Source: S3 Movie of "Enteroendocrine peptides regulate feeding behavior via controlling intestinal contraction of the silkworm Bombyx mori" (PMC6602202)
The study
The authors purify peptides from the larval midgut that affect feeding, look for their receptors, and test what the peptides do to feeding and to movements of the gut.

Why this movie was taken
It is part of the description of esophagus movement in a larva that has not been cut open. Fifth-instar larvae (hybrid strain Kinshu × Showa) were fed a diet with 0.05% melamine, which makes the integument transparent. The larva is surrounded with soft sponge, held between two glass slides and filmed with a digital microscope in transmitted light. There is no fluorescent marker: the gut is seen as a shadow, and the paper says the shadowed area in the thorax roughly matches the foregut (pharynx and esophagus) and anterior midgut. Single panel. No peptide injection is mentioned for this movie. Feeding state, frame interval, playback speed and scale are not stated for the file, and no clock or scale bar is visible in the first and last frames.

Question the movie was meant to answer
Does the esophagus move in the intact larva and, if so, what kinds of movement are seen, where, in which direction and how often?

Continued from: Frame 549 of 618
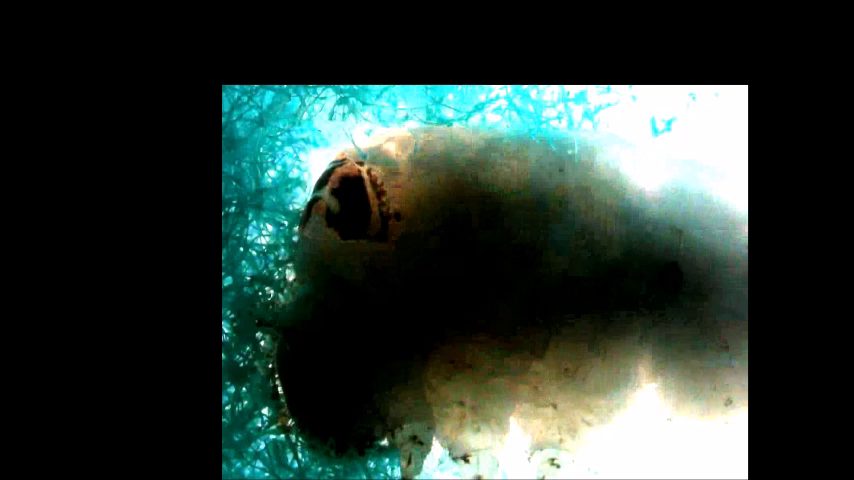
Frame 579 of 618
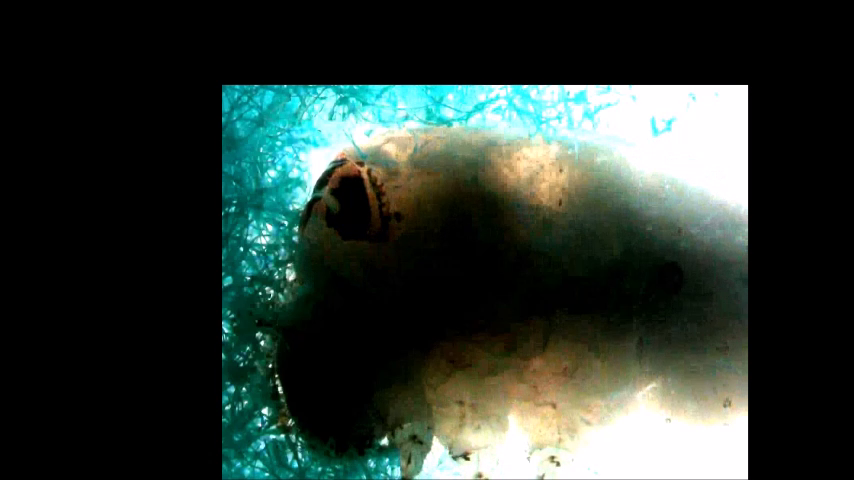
The foregut now carries the posterior contraction forward to mid-back, linking the two sites that the interval after frame 473 left unconnected. The posterior cleft persists at first. Ahead of it a weak clear patch slides from just ahead of mid-back up to the thoracic marking and fades there by about frame 573; it is probably the preceding mid-back wave passing faintly toward the head. As the cleft fills and the glare withdraws, a faint clear band emerges ahead of it, steps steadily toward the head, then brightens sharply and widens at mid-back. Fixed skin spots show the gut edge moving beneath still integument.

This strengthens the reading that the mid-back window near frame 511 was the posterior wave arriving, rather than anterior contraction spreading backward. Ring muscle probably relaxes behind the wave as muscle ahead is recruited, squeezing contents into the hump now crowded between the window and the marking. The ventral edge clears slightly beneath the window, so closure from both sides is plausible. Both waves pass faintly at some stage, so faintness alone need not mean that a wave has died.

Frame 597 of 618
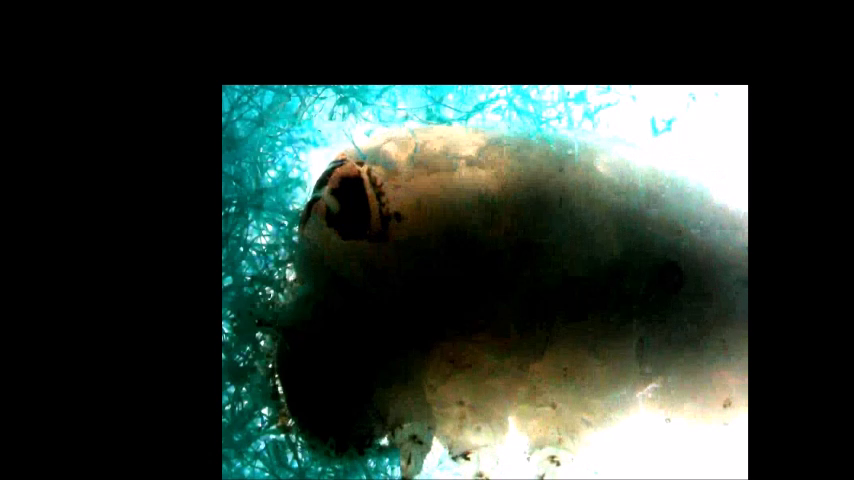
The foregut carries the mid-back contraction forward toward the thoracic marking, so one narrowing can now be followed from the posterior cleft near frame 549 to the anterior gut, in roughly 48 frames. The clear window slides steadily toward the head while the gut refills behind it, darkening the tissue beneath fixed skin spots. The hump ahead is squeezed down as the gut withdraws from the back beside the marking, and the window merges with the clear margin there. The gut next to the marking stays filled until the window arrives, so the narrowing travels in rather than starting locally.

This is among the clearest evidence here for reverse peristalsis: circular muscle probably contracts ahead as it relaxes behind. The wave becomes shallower but reaches the front, so weakening there need not mean failure. Far back, clear gaps begin to open on both the dorsal and ventral sides, probably the next contraction starting near the anterior midgut. Beneath the refilling mid-back the ventral edge fills as well, which supports ring muscle letting go on both sides; contents could still slip backward past the narrowing.

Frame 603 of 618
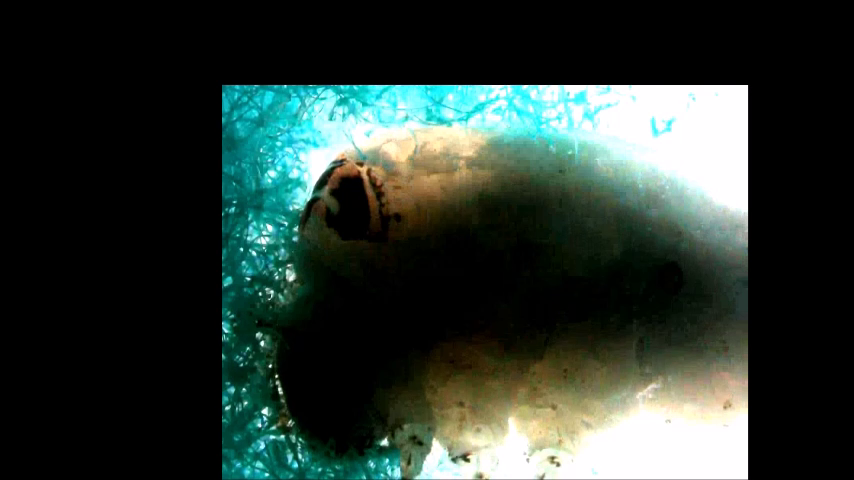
The foregut brings its contraction to the front: the gut withdraws further from the back beside the thoracic marking while mid-back and the stretch behind it refill. The dorsal edge, still partly clear behind the window, darkens as the gut shadow rises toward the back, and the small opening seen there closes. Its pale rim matches the look of filled gut pressed near the back earlier, as near frame 231, not that of a narrowing. Relaxing muscle there probably fills with fluid or food displaced from neighbouring gut.

Farthest back, clear gaps widen on both the dorsal and ventral sides while the legs barely move, so a ring of circular muscle is probably starting the next squeeze near the anterior midgut. This repeats the order of earlier cycles: narrowing at the front, bulge at mid-back, new narrowing behind. The change falls in a single renewal of the picture, so its speed cannot be judged, and the new squeeze has not yet travelled. The marking and skin spots stay still, keeping the movement internal.

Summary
The foregut is a muscular tube linking mouth to midgut. Circular muscle probably narrows it, driven by stomatogastric nerves as in other insects such as locusts [PMC3429060]. Here the foregut, perhaps with the anterior midgut, contracted rhythmically while the skin marking and spots stayed nearly fixed. Clear windows opened where the gut shadow withdrew from the back, and bulges filled between them.

From the first frames to frame 603, where the picture ends, narrowings travelled from behind mid-back to the thoracic marking. About fifteen crossed mid-back between frames 39 and 587. Each took some 50 frames for the whole passage, longer than the gap between waves, so two usually coexisted with a bulge between them. Some passed faintly at one stage yet reappeared nearer the marking. Deep posterior squeezes, dorsal and ventral together, came near frames 313, 473 and 549–561, and another was beginning at the end. Muscle probably contracts ahead as it relaxes behind, but no food particle was tracked, so net transport is unknown.

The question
Largely answered. The foregut region clearly moves in the intact larva. One kind of movement is a contraction wave running headward, from behind mid-back to just behind the thoracic marking, seen throughout the movie; frames 171–207 and 549–597 are good examples. A second is a deep squeeze far back, probably near the anterior midgut, which feeds into such a wave. No midgut-directed wave was convincingly followed, though faint ones could be missed. Waves crossed mid-back regularly, every 39 frames (range 36–44); without a frame rate this cannot become a frequency. Simultaneous ventral clearing supports ring closure in the posterior squeezes and, more weakly, at mid-back. The shadow cannot separate esophagus from anterior midgut.

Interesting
1. The waves run opposite to swallowing. A second larva filmed for the same paper (S4 movie) also shows headward waves in its opening part, so this is not one odd animal, although both were confined. Mixing or reflux is possible; in Manduca a valve impedes backflow from the midgut [PMC10291339]. I am confident of direction, not function. Tracking an opaque meal in fed, starved and loosely held larvae, with and without the frontal ganglion, would test this.

2. The pattern repeats better after two waves (about 80 frames) than after one, and the deep posterior squeezes also fall about 80 frames, or a multiple of that, apart. Perhaps every second wave starts far back. Confidence is moderate, because few posterior squeezes were seen. Long, timed recordings of gut width at several positions, with nerve recordings, could separate one pacemaker from two coupled ones.

3. The hind thoracic leg pulled in near frames 27, 151 and 319, and the ventral clear band brightened each time without a matching dorsal change. Ventral clearing is therefore not always gut; body-wall movement may thin or shift tissue there. Marking leg and body-wall muscles in timed films would separate the two.

